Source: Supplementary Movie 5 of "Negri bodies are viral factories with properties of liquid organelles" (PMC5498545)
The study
The authors infect cultured cells with a recombinant rabies virus carrying a fluorescent P protein (a viral polymerase cofactor). They film the cytoplasmic inclusions where the virus replicates, called Negri bodies, to investigate their physical nature and dynamics.

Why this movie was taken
Infected cells also form stress granules, membrane-less cellular bodies of mRNA and protein. This movie images both structures together. Human U373-MG astrocytoma/glioblastoma cells were transfected with G3BP-eGFP, a stress granule marker (shown in white), and infected 1 h later with rCVSN2C-P-mCherry virus (P-mCherry, marking Negri bodies, shown in red). No drug was added. Single merged panel with plain grey side borders; widefield epifluorescence, 63× objective, 37 °C. The clock at lower left gives time post-infection, from 16:00:00 to 16:49:00 (h:min:s); 50 frames, so about 1 min apart (inferred). Scale bar 5 µm.

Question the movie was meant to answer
How do the red and white structures behave relative to each other over time, and do their contents mix or stay separate?

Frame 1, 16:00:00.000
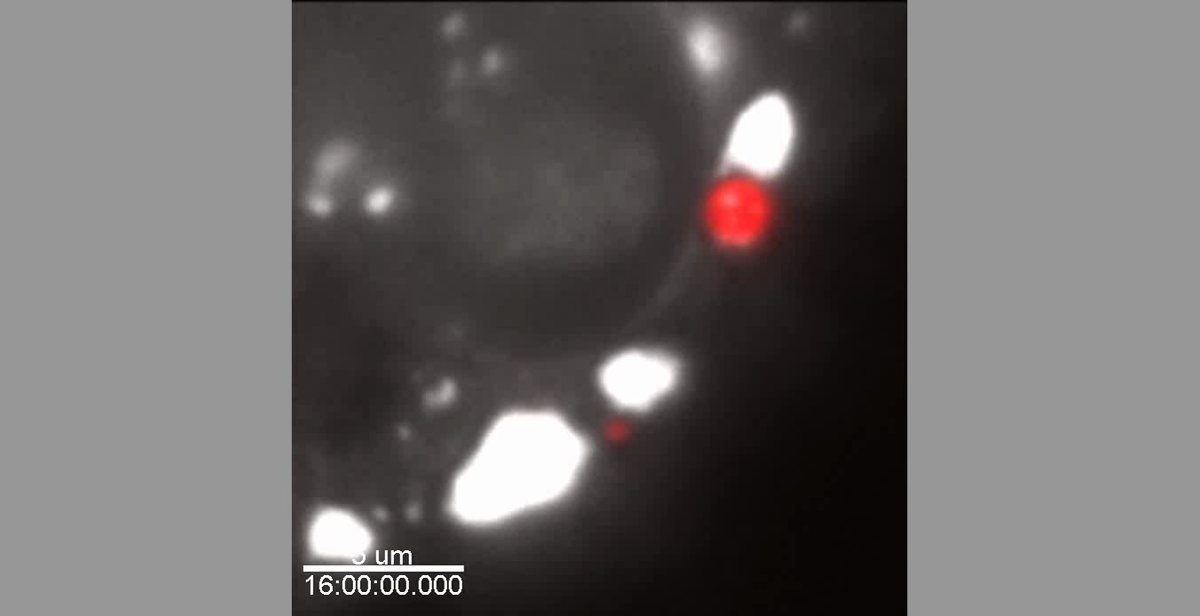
This is a human astrocytoma cell 16 h into rabies infection, and its cytoplasm holds two kinds of membrane-less body. Negri bodies are viral factories where the polymerase, with its cofactor P, transcribes and replicates the nucleoprotein-coated RNA genome. Stress granules are host assemblies of stalled mRNAs and proteins; from other work, they form when stress or viral RNA sensing blocks translation initiation, and G3BP helps nucleate them. Since no membrane encloses either body, their contents could in principle mix on contact, and the movie tests whether they do.

Infection is already established. P-mCherry is concentrated in one smooth, round Negri body about 2 µm across, and a much smaller P-positive body sits about 8 µm away beside another stress granule. The round outline suggests a liquid shaped by surface tension, though one frame cannot prove it. G3BP fills several stress granules about 2–4 µm across, some elongated or irregular, in the cytoplasm bordering a large rounded compartment, probably the nucleus. Infection probably triggered them: no arsenite or other drug was added, and in other work with these cells G3BP-eGFP stayed diffuse without virus, while rabies-induced granules needed the RNA sensor PKR (PMC5066959). G3BP overexpression could still contribute.

The large Negri body already abuts a stress granule, yet each marker stays largely on its own side. Pale specks within the Negri body might be G3BP or out-of-focus overlap, and the saturated granules could hide weak P signal.

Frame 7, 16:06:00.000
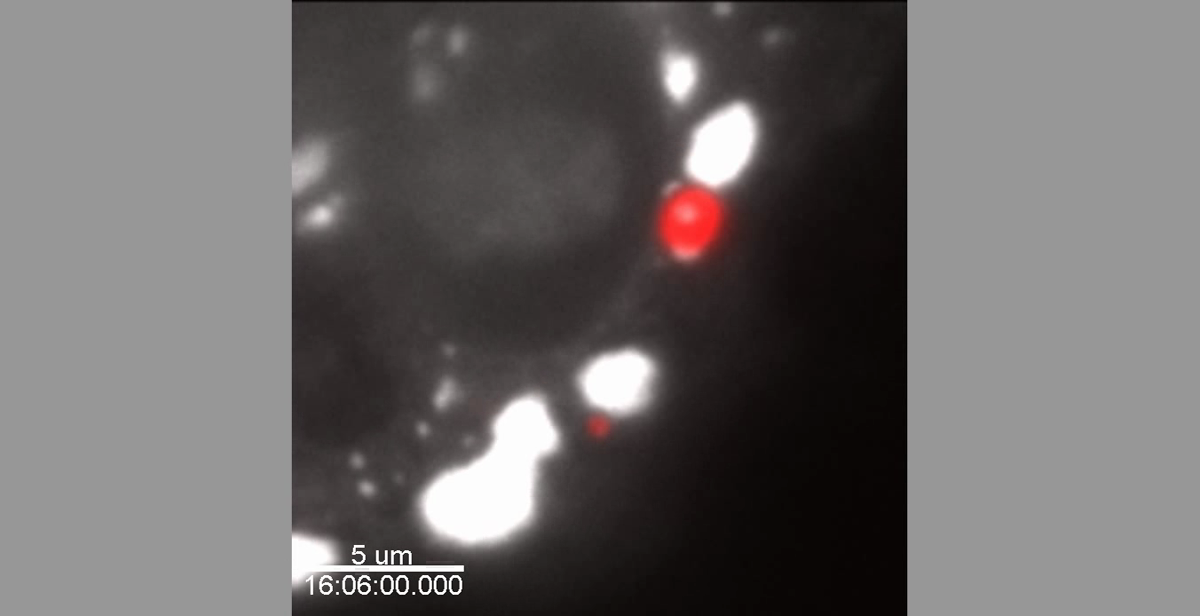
Contact over these six minutes does not lead to mixing. The large Negri body and its neighbouring stress granule stay pressed together, shifting along with the nucleus and probably carried by cell movement, while P-mCherry and bulk G3BP keep a sharp boundary. If they were mutually miscible liquids, their contents should have begun to blend, so different RNA-protein interactions probably hold each phase together.

Small G3BP foci lie around the Negri body from the first minutes: one beside the junction, one at the opposite pole, and one persisting over its interior. Their persistence makes chance out-of-focus overlap less likely, but widefield imaging cannot say whether the interior focus is inside or on top. Enclosure is plausible, since confocal work on rabies-infected cells found G3BP foci inside Negri bodies, in spots poorer in P (PMC5066959).

Both bodies deform. The Negri body goes from round to slightly oval, and the largest stress granule develops a waist between two lobes from about 16:03, so it is pliable, perhaps pulled by cytoskeletal or cytoplasmic forces. The lobes remain joined. The small P-positive body stays beside its own granule, also unmixed.

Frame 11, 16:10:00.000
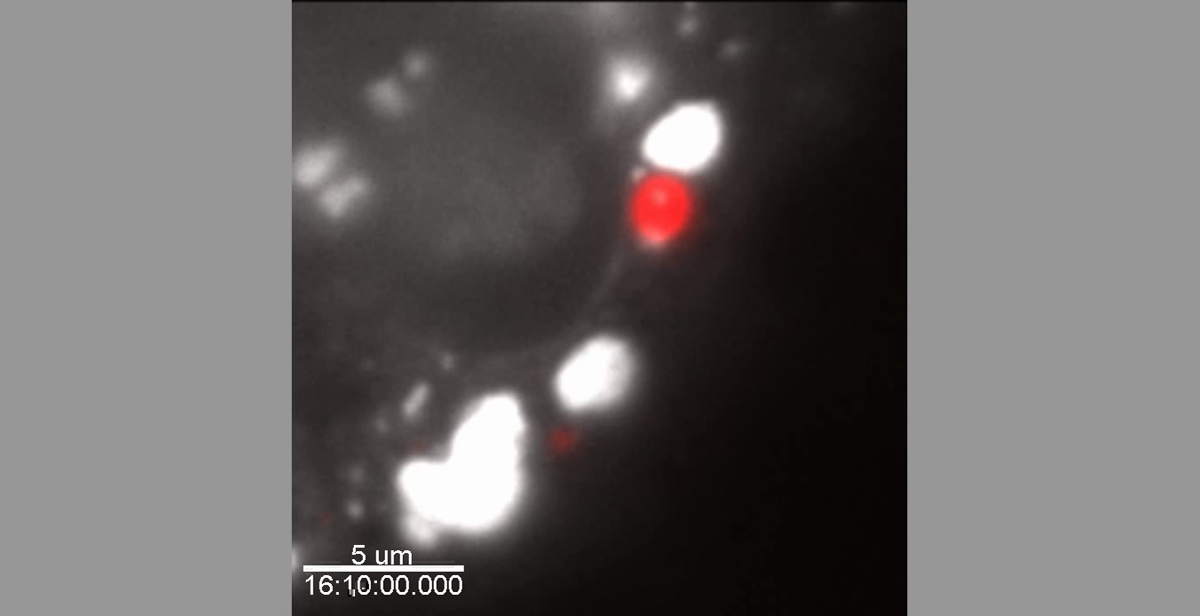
The stress granules keep changing shape within minutes, while the Negri body stays in contact with its granule without blending. The largest granule's waist fills in by about 16:08, as expected if surface tension pulls joined lobes together, but a new lobe then bulges from its side and persists at 16:10. Something must therefore work against rounding, perhaps cytoskeletal or cytoplasmic forces, or a small granule joining from another depth. The granule touching the Negri body also becomes shorter and broader, yet their boundary stays sharp as the pair moves together with the nucleus.

G3BP foci remain at the junction, the opposite pole and over the Negri body's interior; none visibly spreads through the P phase.

The small P-positive body now sits across a narrow gap from its granule, so their association appears looser than that of the large pair. Its dimming probably reflects focus drift, since its granule blurs too, and is not good evidence of dissolution.

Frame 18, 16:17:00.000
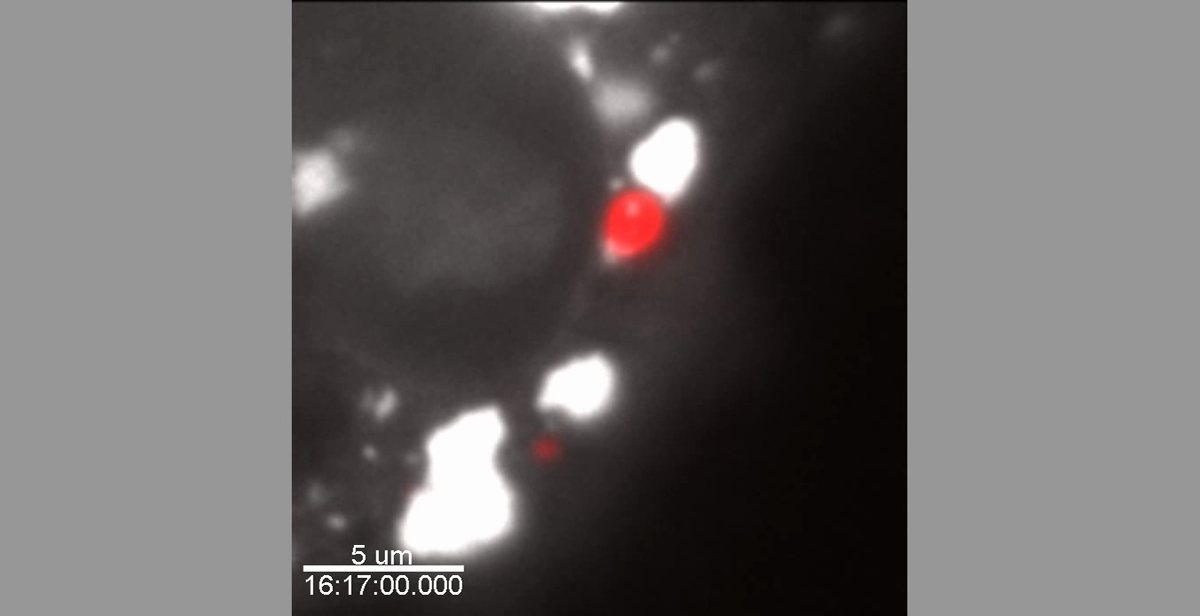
The stress granules remodel strongly while both Negri bodies keep their P-mCherry to themselves. The largest granule absorbs the small lobe at its lower edge by 16:14, probably by fusion. Over the same minutes a deep cleft opens in its flank facing the small P-positive body, then largely refills by 16:16, leaving a broad waist. Such quick reversal fits a deformable, liquid-like body, perhaps indented by an unlabelled organelle or pulled by the cytoskeleton. The small P-positive body never enters the cleft, so it is not the obvious cause.

That body blurs around 16:14 and sharpens again by 16:17, supporting focus drift rather than dissolution. Its neighbouring granule now has a notch facing it, but the gap persists.

The granule touching the large Negri body tapers toward their contact, yet the boundary stays sharp. The pair tilts slightly, and the G3BP focus at the opposite pole shifts in the same sense, suggesting that it is attached to the Negri body's surface rather than drifting past.

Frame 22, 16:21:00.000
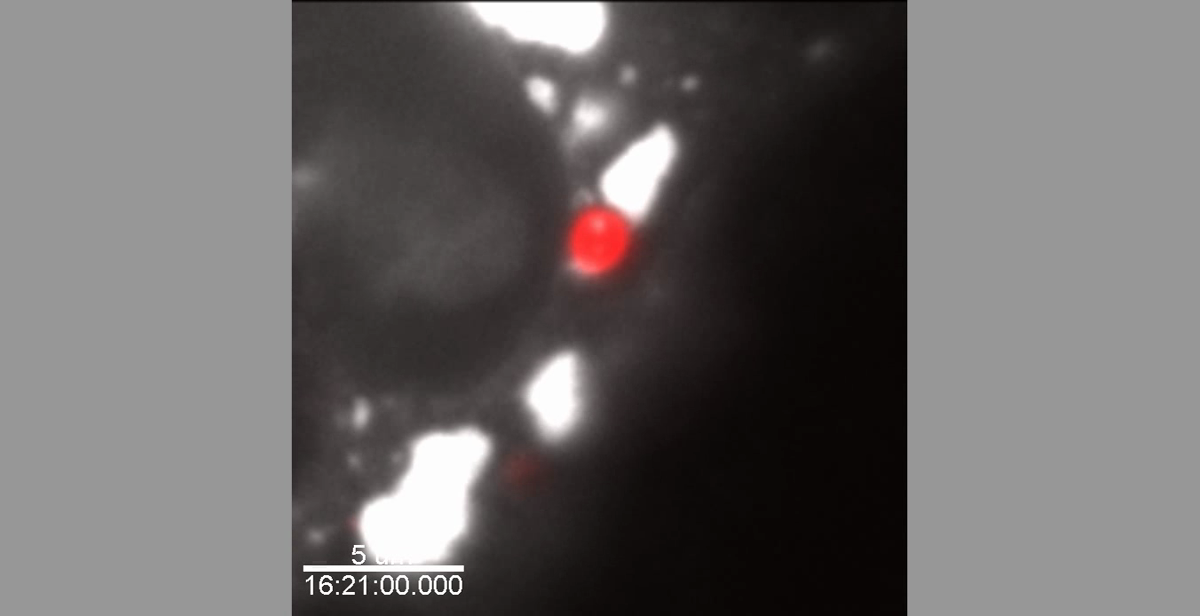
Host granules and viral factory differ in how much they deform: the stress granules stretch and refill within minutes, while the large Negri body stays compact and rounds slightly. The granule touching it draws out into a taper pointing away from the contact, yet their boundary stays sharp and the pair remains attached. The middle granule loses its notch by 16:18, rounds up, then lengthens along a new axis by 16:21. Surface tension could explain the rounding, but the renewed stretching suggests outside forces, probably cytoskeletal or from the moving cytoplasm; in other human cells, stress granules take elongated shapes that match gaps in the microtubule network (PMC9106579). Cell movement also carries another very large granule into view beyond the pair.

The largest granule followed so far pushes out a foot around 16:18–16:19, and by 16:21 its waist is less marked. A tiny P-positive spot, which has lain near this granule's flank since about 16:09, now sits against the foot without visibly mixing, though the saturated granule could hide weak P signal. It could be a viral ribonucleoprotein or a very small Negri body.

The other small P body blurs and dims again, probably by leaving focus. G3BP foci persist over the large Negri body, where a second faint interior speck may now be present, and at its far pole, still without spreading.

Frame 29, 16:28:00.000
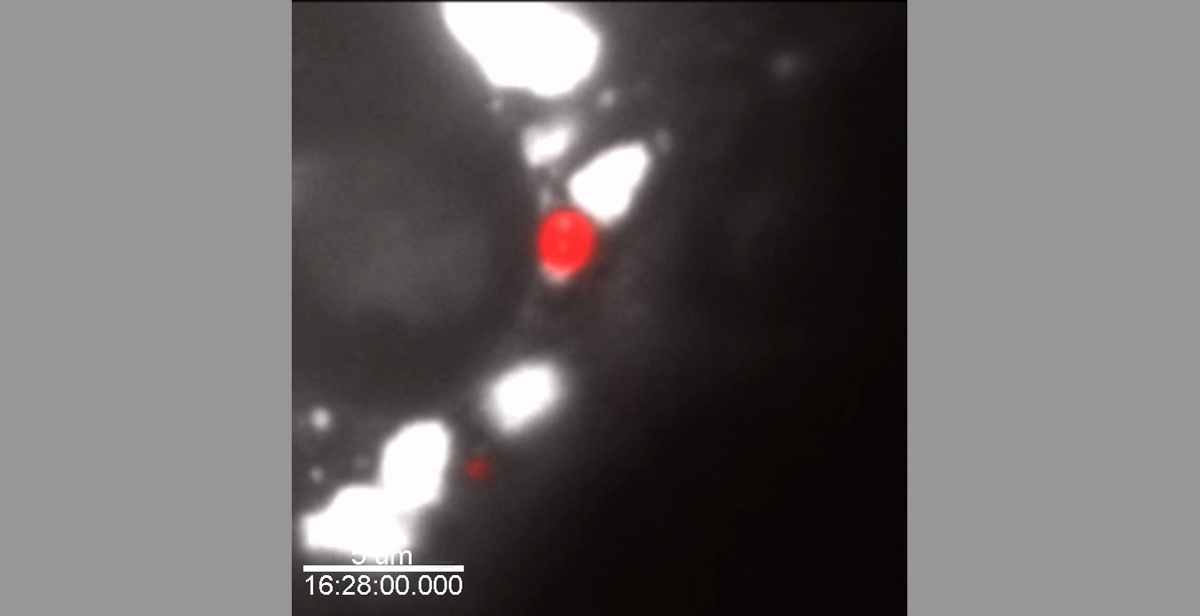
Stress granules show two opposite behaviours while the viral phase stays separate. The large granule beside the small P body lengthens gradually until 16:27, then within about a minute cinches into two lobes, each about 2 µm wide, joined by a neck of roughly 1.2 µm. Surface tension alone would tend to fill in so broad a waist, so a local pull or squeeze, perhaps cytoskeletal, probably drives this. The lobes remain joined, so fission is not established. The other very large granule, still entering the field beyond the Negri body, instead smooths out: a notch about 0.3 µm deep in its edge at 16:26 has halved by 16:28, as expected if surface tension pulls its outline in.

Nearer the large Negri body, two small G3BP foci approach, connect around 16:24 and form one body by 16:26, probably by fusion. Like phases can thus join within minutes, whereas the Negri body, still pressed against its granule, shows no visible blending. Its second interior speck is now clear, and the far-pole focus remains attached.

The tiny P-positive spot stays against its granule until 16:22 and has moved away by 16:23, so even several minutes of apparent contact ended without visible merging. The other small P body sharpens again without merging, further supporting focus drift.

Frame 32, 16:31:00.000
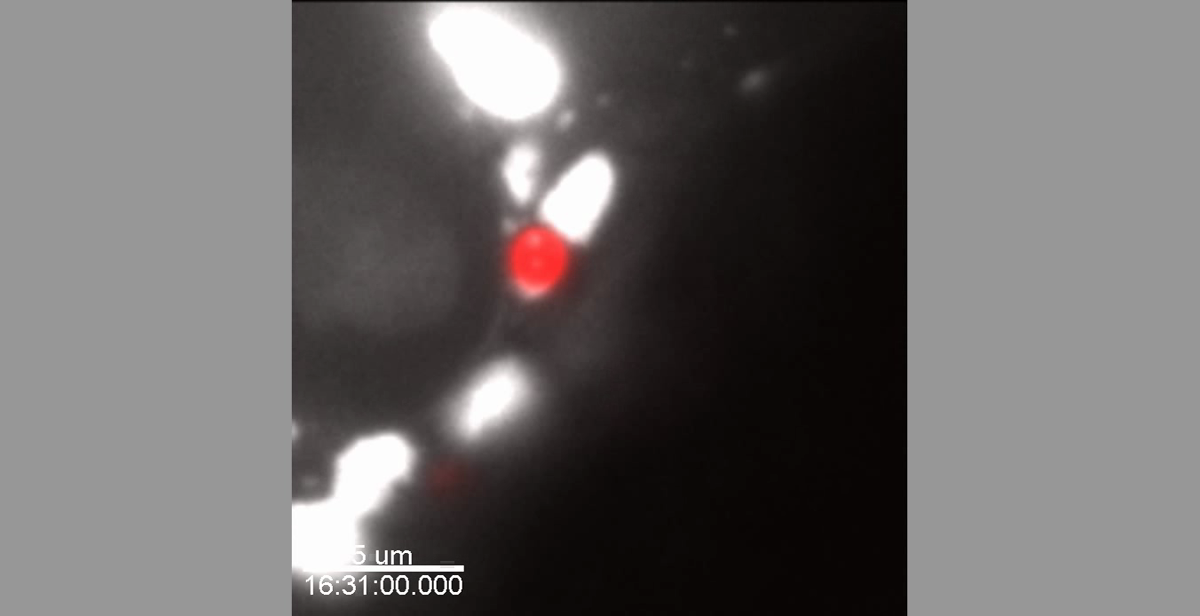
The two-lobed stress granule may come close to splitting, then reconnects. Its lobes are joined by a neck about 1.3 µm wide at 16:29, but by 16:30 the G3BP bridge has dimmed and its bright part has thinned to about 0.6 µm. By 16:31 a bright bridge of about 1 µm links them again. A pull may have stretched the bridge before G3BP-rich material flowed back, as in a liquid-like body. Tilting out of focus is a serious alternative, because the middle granule nearby blurs abruptly at 16:29. Fission is therefore still not shown.

The notch in the very large granule beyond the Negri body is almost gone by 16:29, so that granule settles into a smooth oval. The body formed by the two G3BP foci lengthens along a new axis and looks faintly two-lobed at 16:31, so its parts may not have fully coalesced.

The large Negri body stays nearly round and attached to its granule, which becomes a smoother oval. Their boundary remains sharp and the pair moves about 1 µm with the nucleus, keeping the interior specks and far-pole focus. The small P body blurs again while its neighbouring granule partly sharpens, so they probably lie at different depths, and their apparent gap does not give their true separation.

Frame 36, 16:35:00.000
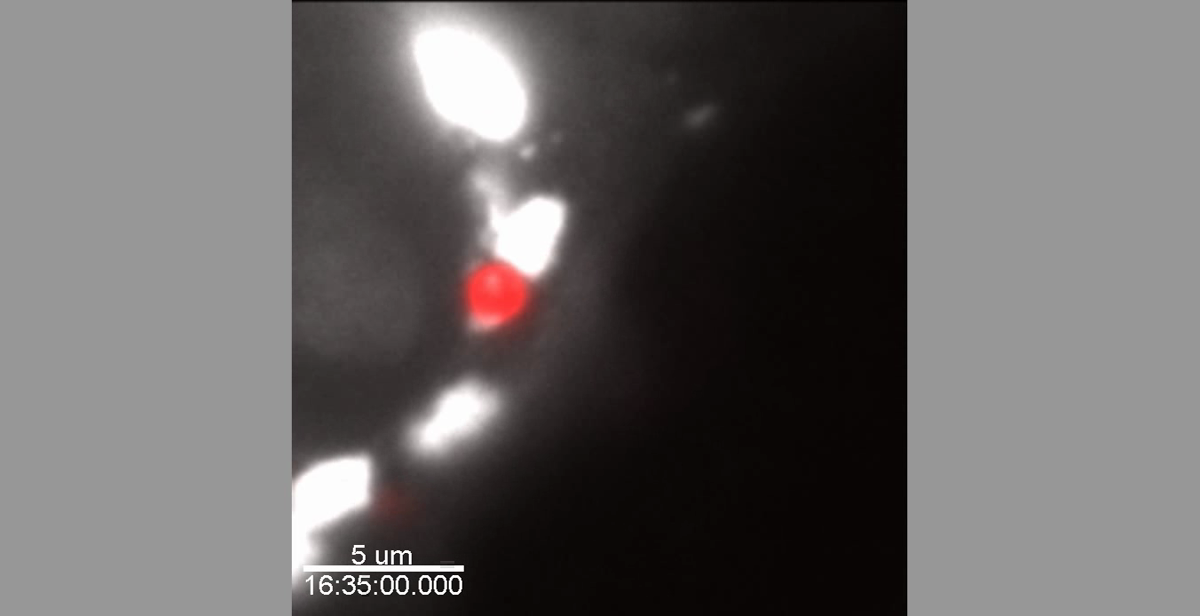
A small stress granule begins to join the larger granule that touches the Negri body, while the viral body stays separate. This is the body formed earlier from two G3BP foci. By 16:33 it is a string of beads whose nearest bead reaches the larger granule's flank. It then dims and spreads, and by 16:35 a tapered G3BP bridge appears to connect the two. Over the same minutes the larger granule becomes shorter and broader, and its bright area grows from about 3.2 to 3.7 µm², as expected if it is taking in material of its own phase. However, overlap at different depths could mimic the bridge and add to this area, and focus loss could explain some of the dimming, so fusion is probable rather than shown.

The Negri body stays round, with a sharp boundary against the remodelling granule. Its far-pole G3BP focus persists, but the second interior speck is less distinct at 16:35, and focus could explain that.

The nucleus and all these bodies move together by roughly 1.7 µm, probably with the cell. This carries part of the two-lobed granule out of view, so its fate cannot be followed.

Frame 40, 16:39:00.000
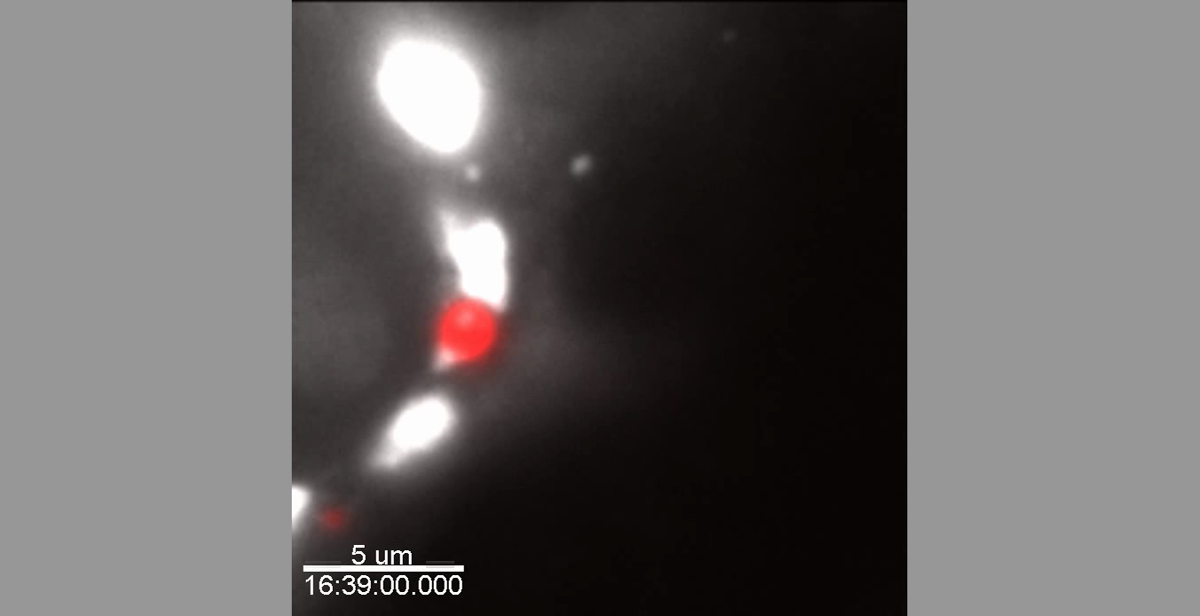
The stress granule touching the Negri body appears to be taking in its smaller partner, strengthening the case for fusion. The G3BP strand between them stays diffuse at 16:36, but the larger granule then bulges toward it. By 16:38 the strand joins a shoulder of the granule, and by 16:39 it is a short, bright horn on a longer, forked body. This slow, incomplete rounding suggests a viscous or externally pulled condensate, although strand movement through focus could contribute. A small G3BP focus beside the Negri junction also becomes indistinct by 16:39, perhaps absorbed, perhaps out of focus.

The Negri body stays round and attached while its partner remodels, with a sharp boundary, so like phases join while the P-rich phase remains separate. Its interior speck and far-pole focus persist.

Elsewhere, the granule beyond the fusing pair becomes rounder, consistent with surface tension, whereas the middle granule draws out a tail. The small P body sharpens again and remains unmixed, another sign that its earlier dimming was focus drift.

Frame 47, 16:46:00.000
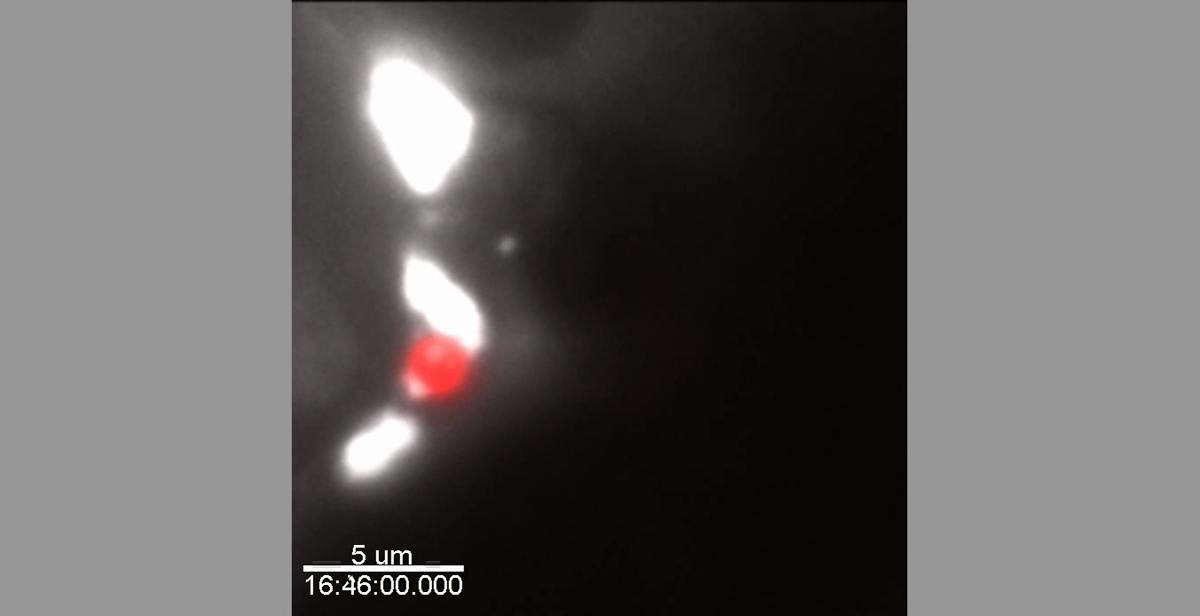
The stress granule touching the Negri body consolidates, so fusion with its smaller partner is now the best reading. The G3BP horn broadens into the main body, and the fork fills in by about 16:42. The product does not round up, however: between 16:39 and 16:45 it stretches from about 2.8 to 3.4 µm and thins, leaving a spindle that is only slightly blunter at 16:46. A free liquid drop would shorten after fusion, so an external pull, or confinement between its neighbours, probably outweighs surface tension here.

The Negri body stays round with a sharp boundary, even as the granule slants across it. Its interior speck and far-pole G3BP focus persist. A faint focus still appears beside the junction at 16:40–16:42, so the loss suggested earlier was probably focus drift, not absorption.

The largest granule in view changes from oval to angular, with a point toward the fused granule, while the middle granule's tail is absorbed into a more uniform rod. Corners are not what surface tension would produce, so cytoskeletal or neighbouring structures probably shape them. A lone G3BP focus moves closer to the fused granule, from about 3.2 to 2 µm, without joining. Continued drift carries the small P body out of view by 16:42.

